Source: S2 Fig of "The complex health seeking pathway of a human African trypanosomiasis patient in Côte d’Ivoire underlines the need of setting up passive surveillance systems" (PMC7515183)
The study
The authors reconstruct the clinical, geographical and financial history of an 11-year-old girl in Côte d'Ivoire who was investigated for human African trypanosomiasis (sleeping sickness, caused by Trypanosoma brucei gambiense) under a passive surveillance scheme. Clinical suspects are first tested for antibodies with rapid tests; those positive in at least one go on to a search for the parasite itself under the microscope.

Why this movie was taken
It records the parasitological examination of her whole blood in September 2017 by the mini-anion exchange centrifugation technique (mAECT). In this method blood is passed through a column that holds back blood cells but lets any trypanosomes through; the eluate is centrifuged and the bottom of the collector tube is viewed live. Single panel, apparently transmitted light, with no fluorescent marker. There are 114 frames of 640 by 480 pixels; magnification, scale, frame interval and duration are not given. There are no labels, and the paper does not say what the individual objects or the dark band at the left are.

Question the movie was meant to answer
Are trypanosomes present in this blood sample, and if so, how many?

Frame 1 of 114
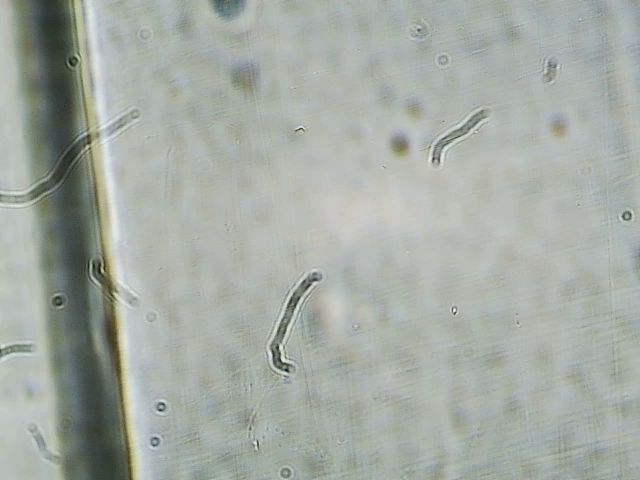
The mAECT separates by surface charge: blood cells bind the anion exchanger, while the less negatively charged African trypanosomes pass through and are spun into the collector tip, so even a sparse infection can become visible. A bloodstream *T. b. gambiense* is a slender, tapering cell whose flagellum runs along an undulating membrane. Its beat bends the cell and drives it flagellum-first, which makes swimming the strongest sign of a living parasite in this unstained, refraction-based view. The movie tests whether anything here swims that way.

In this first frame, no object can be called a trypanosome from shape alone. The conspicuous elongate bodies have blunt ends, near-uniform width, very different lengths and sometimes sharp kinks, with no visible flagellum, so they are poor matches and more likely fibres, filaments or other debris. One lies across the dark band, probably the tube wall, and stays distinct on both sides, suggesting that it may lie in a different plane from the eluate. The round bodies could be escaped blood cells, bubbles or particles. Much smaller specks and short curved forms, including one in the upper middle of the eluate, remain candidates, and only independent movement would separate living parasites from inert material.

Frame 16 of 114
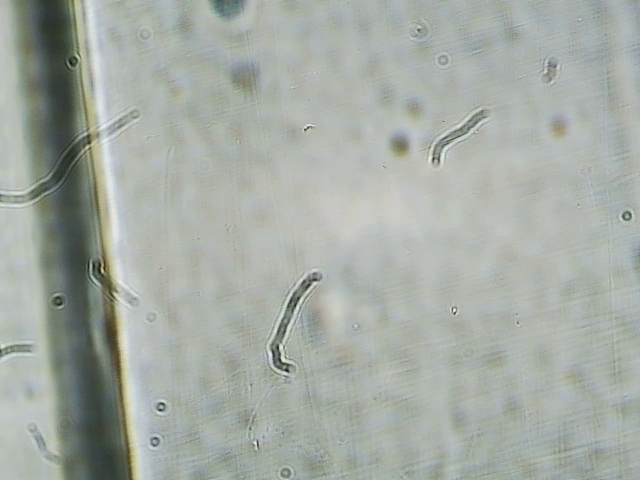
One small curved cell in the eluate is swimming like a living trypanosome: it bends one way, then the other, and moves away from the tube wall by a little over half its length. It is arched at frames 1 and 2, cupped at 3 to 5, arched again at 7 and 8, cupped at 12 to 14 and arched at 16, so its curvature reverses and returns after about nine frames. At frames 7, 10 and 11 it holds two opposite curves at once. A stiff curved particle that tumbles could not do that, so the cell is bending itself, probably by waves of its flagellum.

The end facing away from the wall, which leads, draws out into a faint, thin extension at frames 10 and 15. This is probably the flagellum-bearing front, though the flagellum is not resolved from the body. The specks and round bodies around it hold their places, which argues against bulk flow, at least near any surface they are stuck to. The large elongate bodies neither bend nor move and are probably inert. With no frame interval, neither speed nor beat rate can be given. So far the count is one likely parasite.

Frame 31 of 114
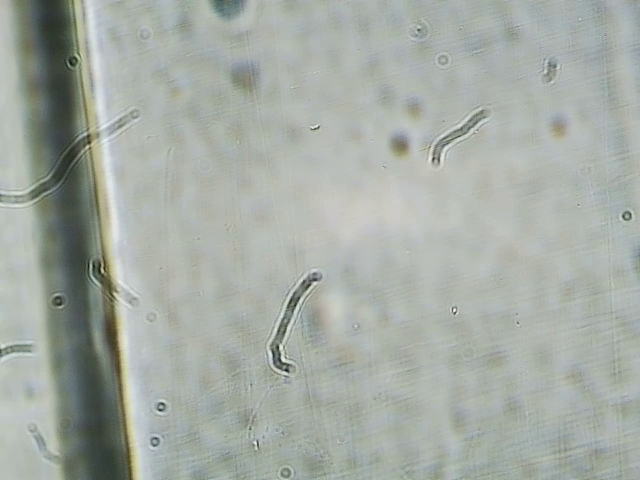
The same cell keeps sending bends along its body while it travels steadily toward the kinked, fibre-like body on its far side from the tube wall. It is cupped at frames 20 to 23, arched at 24 to 26, has two opposite curves at 29 and is cupped again at 30 to 32, so the reversal seen in the first frames continues at about nine frames per round. The side-to-side displacement appears first near the leading end and later toward the trailing end. In other work, forward-swimming *T. brucei* sends its beat from flagellar tip to base (PMC3499580), which this order resembles; if the true beat is faster than the frames, however, the apparent wave could mislead.

The thin end again points forward at frames 17 and 24. The cell advances a little over half a body length, with only small steps back. In other work, trypanosomes in thin, cell-free fluid often tumble with repeated beat reversals (PMC3499580); this cell instead keeps one heading. Neighbouring specks stay in place and none bends, so the count remains one likely parasite.

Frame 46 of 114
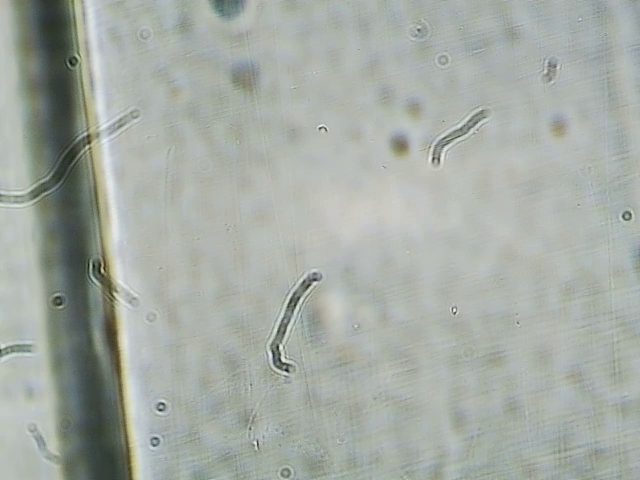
The likely trypanosome bends more deeply in this interval and begins to shorten strongly in some frames. The shallow cup of frame 31 becomes an arch at 34 and 35, nearly straightens at 36, folds into a tight U at 39 to 41, is short and dark at 42, and opens into a hook and then a deep arch at 43 to 46. A rigid curved particle rolling about its long axis could look straight and then reversed, but it could not deepen its curve this far, so active bending explains the sequence better. Rolling or tilting probably adds to the shortening at 42, because the cell looks darker there, as it would if more of its length lay along the line of view.

The cell advances about half a body length away from the tube wall at a fairly even pace, so the deeper bending does not stop its travel. All other bodies stay in place without bending, and the count remains one likely living parasite.

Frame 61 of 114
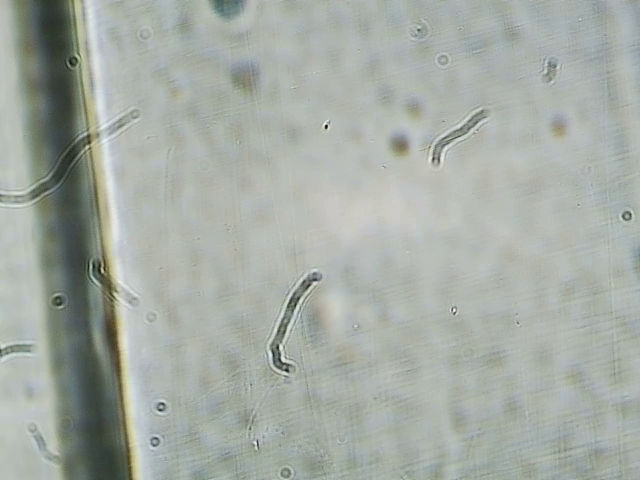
The likely trypanosome now alternates between open and strongly foreshortened postures, probably because it curls tightly, turns partly end-on as it swims, or both. The arch at frame 46 gathers into a dark mass at its leading end by 47 to 49. The mass then lies at the trailing end, with a thin limb reaching forward, at 51 and 52; the cell opens into a hook at 53, gathers at the leading end again at 55 to 57, and is compact with a thin forward limb emerging by 59 to 61. This front-to-back order, seen twice, fits a bend running back along a flexible cell, and the repeated opening argues against a cell that has rounded up and died.

In other work, swimming bloodstream trypanosomes also rotate about their long axis, roughly once every eight beats (PMC3499580), so a curved cell would alternately show its side and its end. Fixed bodies stay equally sharp, so the darkening comes from the cell and not from refocusing. Net advance is about a third of a body length, still away from the tube wall. Nothing else moves, and the count stays at one likely living parasite.

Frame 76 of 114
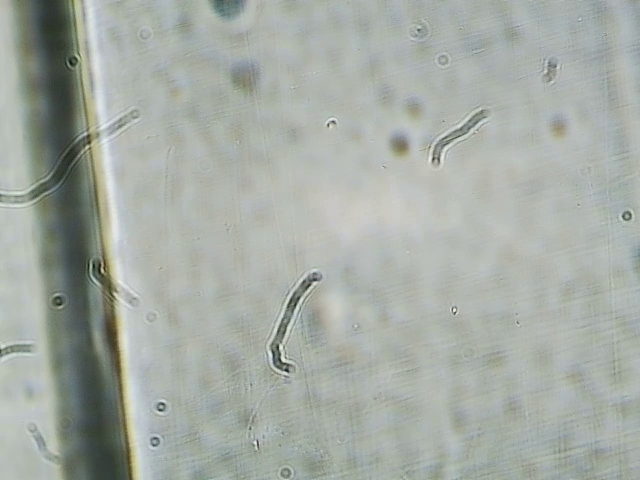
The likely trypanosome is still actively bending, and its full reopening weakens any reading of the previous interval as a cell slowing down or dying. It forms a tall hook at frames 63 to 65 with its thin end curving forward, slants at 66, gathers into a short, dark body at 68, shows a small cup at 69, stays compact through 72, slants again at 73 and opens into a clear arch by 75 and 76. Arches or hooks at frames 53, 64 and 76 follow one another at intervals of about eleven frames, so the alternation is fairly regular. It could be the flagellar beat sampled slowly, or rotation of the whole curved cell; without a frame interval the two cannot be told apart.

The cell gains a little under half a body length, mostly up to frame 66 and again after 73. Between those frames, while it is mainly short and dark, it advances more slowly, perhaps because it is turning partly out of the plane of view, where travel would not show. Nothing else bends or travels, so the count remains one.

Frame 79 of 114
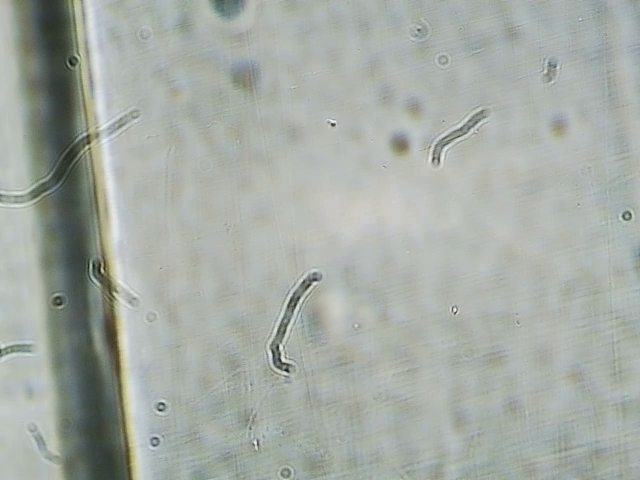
The likely trypanosome goes from an open arch to a short, dark body in only three frames, so it is still bending or rotating vigorously. The arch of frame 76 tightens at 77 until both limbs hang side by side, becomes a low form with its dark mass at the leading end by 78, and is compact at 79 with a pale limb still trailing toward the wall. The same gathering at the leading end followed the arch at frame 46. Most of the change falls between frames 77 and 78, so the cell can probably pass through shapes that the recording misses. In other work, bloodstream trypanosomes beat at about 18 per second (PMC3499580), but without a frame interval this movie cannot test such a rate.

The cell's centre shifts only slightly, no less than expected from its usual slow pace over three frames, so this is not evidence of bending on the spot. The bodies along the tube wall and elsewhere in the eluate neither bend nor travel, and the count stays at one likely living parasite.

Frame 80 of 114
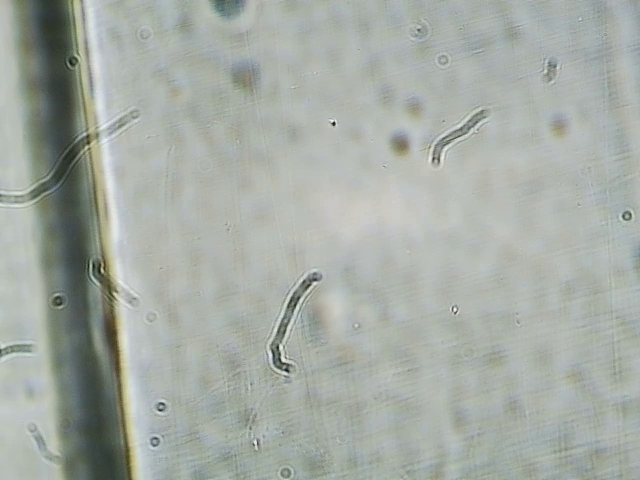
The likely trypanosome stays short and dark across this single frame step, probably still curled or partly end-on to the view. At most it looks slightly more compact than at frame 79, a difference too small to count as a separate bend, and its centre does not measurably move. Because the cell changed shape strongly between frames 77 and 78, one quiet step shows only that its shape changes are uneven from frame to frame. It cannot show that the flagellum has paused, since a curled or end-on cell could keep beating with little visible change in outline.

The long body crossing the presumed tube wall and the short bent one below it keep their shape and position, which still fits inert material. The count remains one likely living parasite.

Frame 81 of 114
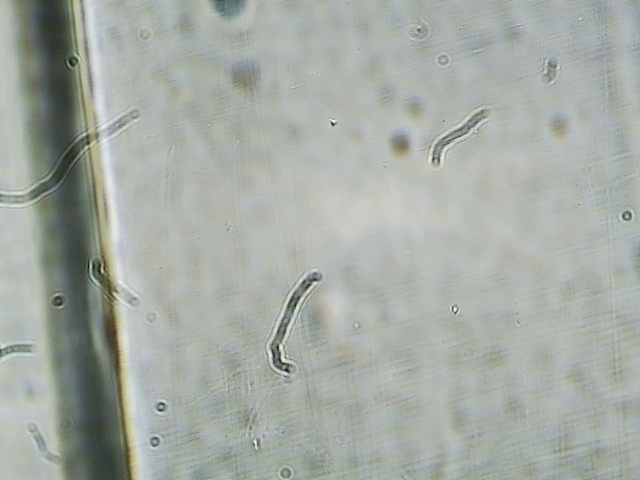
The likely trypanosome shifts its posture in this single step while staying short: the dark mass that sat at its leading end at frame 80 lies nearer the tube wall at 81, and a small limb begins to show on the side away from the wall. The cell made the same exchange between frames 49 and 51 and between 57 and 59, just before it opened, so this is probably the next bend passing back along the body as the flagellum beats or the cell rolls.

The slightly paler look is weaker evidence, because fixed specks are also going out of focus around these frames; their refocusing cannot, however, move the dark mass from one end of the cell to the other. One step is too short to judge travel. The long body crossing the presumed tube wall and the short bent one below it keep the same curves and positions. Nothing else bends or travels, and the count remains one likely living parasite.

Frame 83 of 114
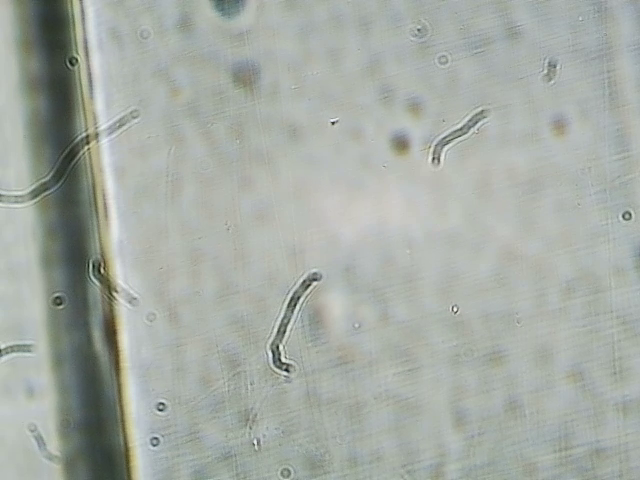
The likely trypanosome is opening again, so the compact outline of frames 79 to 81 was a passing posture and not a cell that has stopped moving. At frame 82 the dark mass lies at the trailing end with a short limb pointing away from the tube wall, and by 83 that limb is longer and slanted. At frame 78 the arrangement was reversed, with the dark mass leading and the pale limb toward the wall. The bend has therefore probably passed from front to back along the cell, or the cell has rolled enough to present its other end.

Fixed specks are still slightly defocused, which could soften the outline but would not lengthen one limb. The centre shifts only slightly away from the wall, too little over two frames to judge propulsion. The long bodies at the presumed tube wall keep their curves and positions, and nothing else bends independently. The count remains one likely living parasite.

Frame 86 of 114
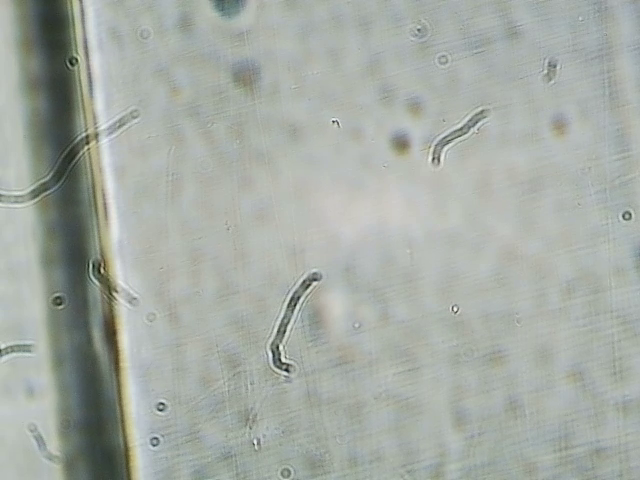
The likely trypanosome completes its reopening in three frame steps and ends as an open hook. The limb pointing away from the tube wall, already visible at frame 83, extends further at 84 while the dark mass stays at the trailing end; the cell spreads into a low, nearly full-length form at 85, and by 86 both limbs of an arch are visible, the longer and thinner one leading. This steady unfolding fits a bend passing back along a flexible cell as its flagellum keeps beating, with body rotation probably helping.

The arch follows the one at frames 76 and 77 by about ten frames, so the cell has gone from arch to compact and back at its usual pace, which argues against a rigid particle or a dying cell. Its centre moves roughly a tenth of a body length away from the tube wall, no slower than its earlier pace. The bodies at the wall neither bend nor travel, and the count stays at one likely living parasite.

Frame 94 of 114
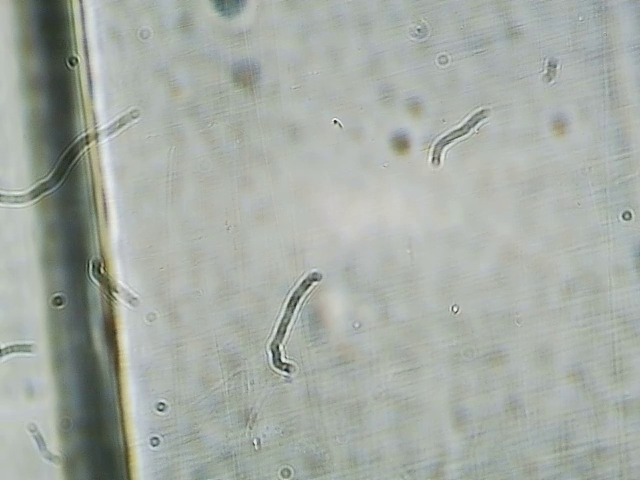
The likely trypanosome completes another round of bending and probable rolling. The open arch of frame 86 gathers into a dark mass at its leading end by 87 to 89, is most compact at 90 as the mass moves to the trailing end, bends into a shallow cup at 91 with its far limb raised, is short again at 92, and then reopens as an arch at 93 and a slanted cell at 94. Gathering first at the front, then at the back, and then unfolding forward repeats the order seen after frames 46 and 77.

From frame 92 the end nearer the tube wall is dark and thick, while the other thins to a faint tip at 93 and points away from the wall, the direction of travel. A thin, leading end fits the tapering, flagellum-bearing front of a trypanosome and matches frames 10, 15, 24 and 52. The fixed specks are defocused throughout, so contrast alone is less reliable here, but a constant defocus cannot produce these changes of form. The cell gains only about a tenth of a body length, roughly half its earlier pace. The bodies at the wall stay fixed, and the count remains one likely living parasite.

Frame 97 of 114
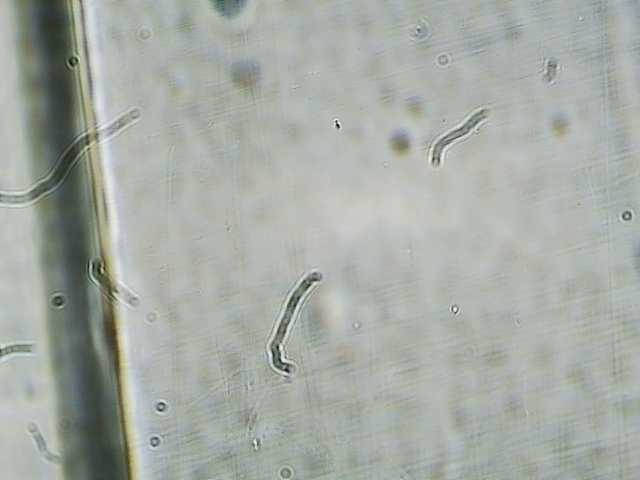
The likely trypanosome is still bending and probably rolling, and it swings from an open hook to an upright posture in three frame steps. The slanted cell of frame 94 becomes a hook at 95, its dark thick part still nearer the tube wall and its thin limb curving forward and down. At 96 it is a low form with the dark part now at the leading end, and at 97 it stands nearly upright, almost as long as before but turned across its direction of travel. The gathering at the leading end after an open arch also followed frames 46, 77 and 86, and this recurrence at roughly ten-frame intervals fits a beating, rotating cell better than random tumbling.

The thin limb at frame 95 still points away from the wall, so it supports the guess that this is the flagellum-bearing front. The cell's centre shifts slightly sideways more than forward. The bodies at the presumed tube wall stay rigid and fixed, and the count remains one likely living parasite.

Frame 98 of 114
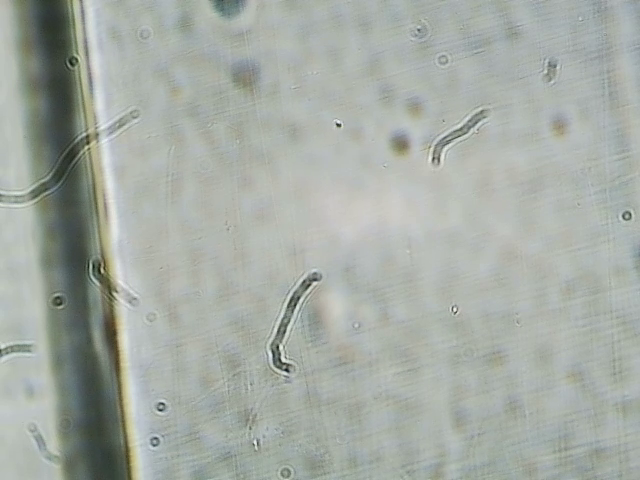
The likely trypanosome shortens in this single step: the nearly upright, two-part form of frame 97 becomes a shorter, rounder, dark body at 98. A cell that is curling or turning toward end-on as its flagellum works would look like this. The fixed specks are also coming back into focus around these frames, which may sharpen and darken the outline, but would not remove part of its length. The earlier compact phases, such as frames 79 to 82, also lasted several frames before the cell opened again, so a short outline here is no sign that the cell is stopping.

The cell's centre shifts by no more than a small fraction of its length, and one step is too short to judge propulsion. The long body crossing the presumed tube wall and the bent one below it keep the same curves and positions, as expected of inert material. The count remains one likely living parasite.

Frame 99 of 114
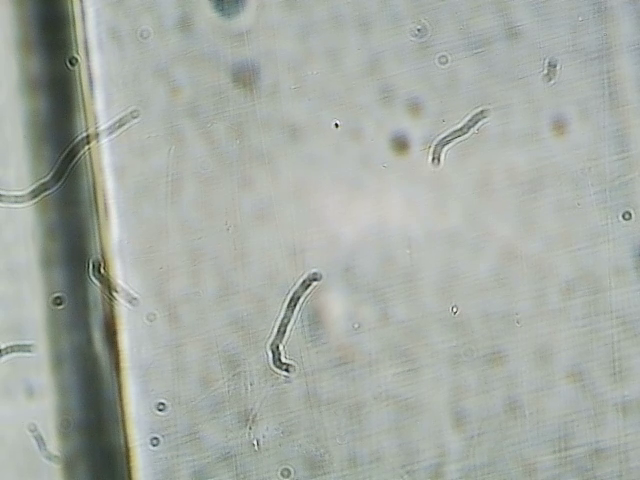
The likely trypanosome remains foreshortened, as at frame 98, probably with the cell still curled or partly end-on. Its outline goes from the rounder form at frame 98 to a narrower, more upright one, and its centre seems to slip very slightly toward the tube wall, against the slow drift so far. Both changes fit a flagellum still rolling or rocking the cell, but they are near the resolution limit while fixed specks are also regaining focus. A single small backward step does not show a reversal of swimming.

The long body crossing the presumed tube wall and the bent one below it keep their exact curves and positions, so neither shows any sign of swimming. The count remains one likely living parasite.

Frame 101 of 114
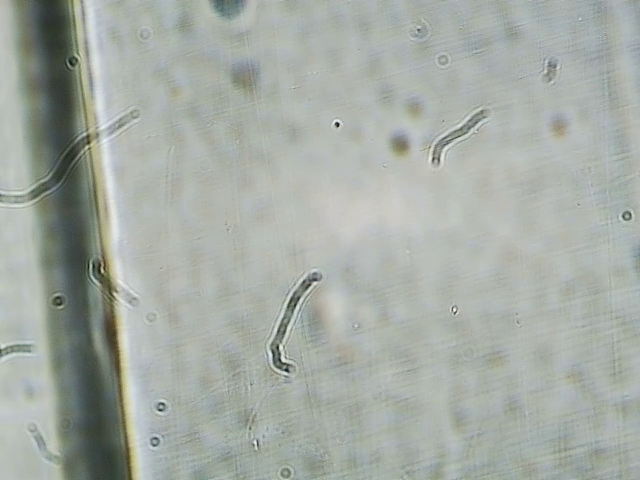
The likely trypanosome stays foreshortened, probably still curled or seen nearly end-on, so the compact phase that began at frame 98 now spans four frames, about as long as the one at frames 79 to 82. Its outline is narrow at frame 99, broader at 100 with a small limb rising on the side away from the tube wall, and almost round with a clear refractile rim at 101. The round form fits a view close to the cell's long axis, although a tight curl would look similar. Part of the sharper rim comes from the image regaining focus, since fixed specks sharpen over the same frames, so these changes only weakly support continued beating until the cell opens again.

The cell's centre moves slightly away from the tube wall and then partly back, so the backward slip at frame 99 was probably rocking and not a change of swimming direction. No other body bends or travels, and the count remains one likely living parasite.

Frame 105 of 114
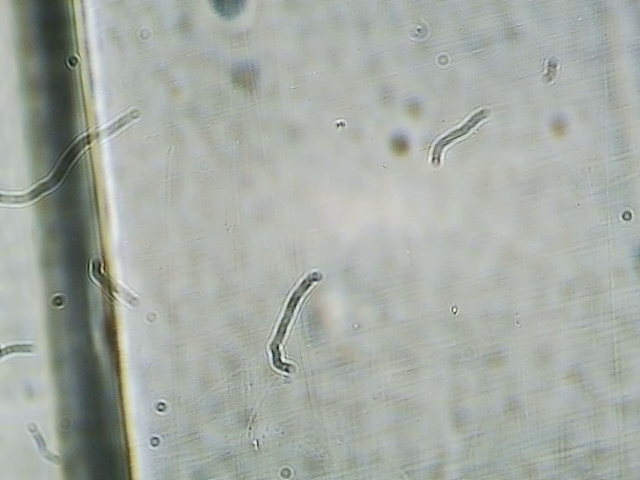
The likely trypanosome opens again, so the compact phase was a passing posture and not a sign that the cell was stopping. The unfolding is gradual: from the round body of frame 101 a faint limb appears on the side away from the tube wall at 102, lengthens at 103, and by 104 lies as a low, extended cell with its dark thick part nearer the wall. At 105 it bows into a shallow arch. The dark part at the back and a limb growing forward repeat the openings at frames 51 to 53 and 82 to 86, as expected if the flagellum keeps bending and rolling the cell in a repeating cycle.

At frame 104 the paler, thinner end again points away from the wall, as at frame 94, and this supports its reading as the flagellum-bearing front; at 105 both halves are dark and the difference is lost. The cell's centre moves at most a quarter of a body length away from the wall. The long bodies stay rigid and fixed, and the count remains one likely living parasite.

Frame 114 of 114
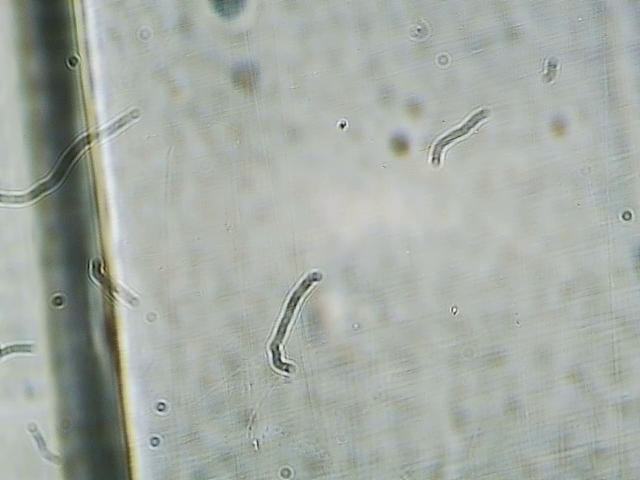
The likely trypanosome runs through one more arch and then folds or rolls back into a foreshortened posture. The shallow arch of frame 105 becomes a larger, slanted arch at 106, with its leading limb bent down; the cell shortens at 107, slants at 108, is small and dark at 109 and 110, and is round from 111. It broadens again by 113, and at 114 a curled limb stands out from the dark body, which may be the start of another opening. The order matches earlier rounds, so the final compact phase need not mean a weakening beat.

Short, dark postures fill about half or more of each round since frame 48, whereas before frame 39 the cell was almost always extended. Deeper curling or turning partly end-on could explain this; loss of vigour is possible but not shown. The cell gains about a fifth of a body length away from the tube wall, while the long bodies stay rigid and fixed. The movie therefore supports one living, flexible, slowly advancing parasite in this view. Repeated bending makes a trypanosome the best explanation, but shape here cannot identify the species, and immobile or out-of-focus parasites could be missed.

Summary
The mAECT uses surface charge to hold back blood cells while trypanosomes pass through and are spun into the collector tip, where a living parasite shows itself by swimming. A trypanosome swims by beating a flagellum attached along its flexible body, which bends and turns the whole cell. One small cell in this eluate behaves that way. Through frames 1 to 38 it lies mostly extended and reverses its curvature about every nine frames, with displacement appearing first at its leading end and later toward its trailing end. From about frame 39 it curls more deeply or turns partly end-on, and it then passes from arch to compact body and back about every ten frames until the end: arches or hooks recur near 46, 53, 64, 76, 86, 94 and 106. In most of these rounds the dark mass gathers first at the leading end, then at the trailing end, before a thin limb unfolds forward. The cell travels about three body lengths, mainly away from the presumed tube wall, often with its thinner end in front. The long, blunt bodies stay rigid and fixed, so they are probably inert. Times are frame numbers only, because no interval is given.

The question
Partly answered. The movie supports a trypanosome being present, with one likely living parasite in this view. The strongest evidence is the regular, reversible bending, the two opposite curves held at once at frames 7 to 11, which a rigid particle cannot show, and travel in one main direction with the thin end leading, while every other body stays fixed. The flagellum and undulating membrane are not resolved separately from the body, so identification rests on movement and on the method's selectivity, and the species cannot be read from these images. Fixed specks defocus between about frames 79 and 102, so contrast there is less reliable, but the same cycle is seen before and after. One is a minimum count for this field: immobile, out-of-focus or out-of-view parasites would be missed, and the number in the whole sample is unknown.

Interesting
First, the shape cycle is regular, at nine to ten frames, but its meaning is open. In other work, *T. brucei* beats at about 18 per second and rotates about once per eight beats (PMC3499580). The cycle could be whole-body rotation, the beat itself, or a faster beat sampled too slowly. Confidence in the recurrence is high, in its cause low. Imaging at hundreds of frames per second with a known interval would decide.

Second, the cell advances roughly a third of a body length per early cycle, in one main direction. This is not evidence of poor swimming: in other work one fast-swimming cell moved 9.2 micrometres in 6.5 beats (PMC3499580), under half of a cell about 20 micrometres long. The heading is also steadier than the tumbling often seen in thin fluid. A weak current is possible, because the fixed bodies could be stuck to a surface and miss it. Confidence is moderate; tracer beads in the same eluate would test it.

Third, net advance falls by about a third after frame 86, and compact postures are commoner after frame 48 than before 39. The cell may be tilting out of the plane, so that travel and length are both hidden, or it may be tiring. Its cycle does not clearly slow, which favours tilt slightly. Confidence is low for one cell; longer recordings with focal stacks would test it.

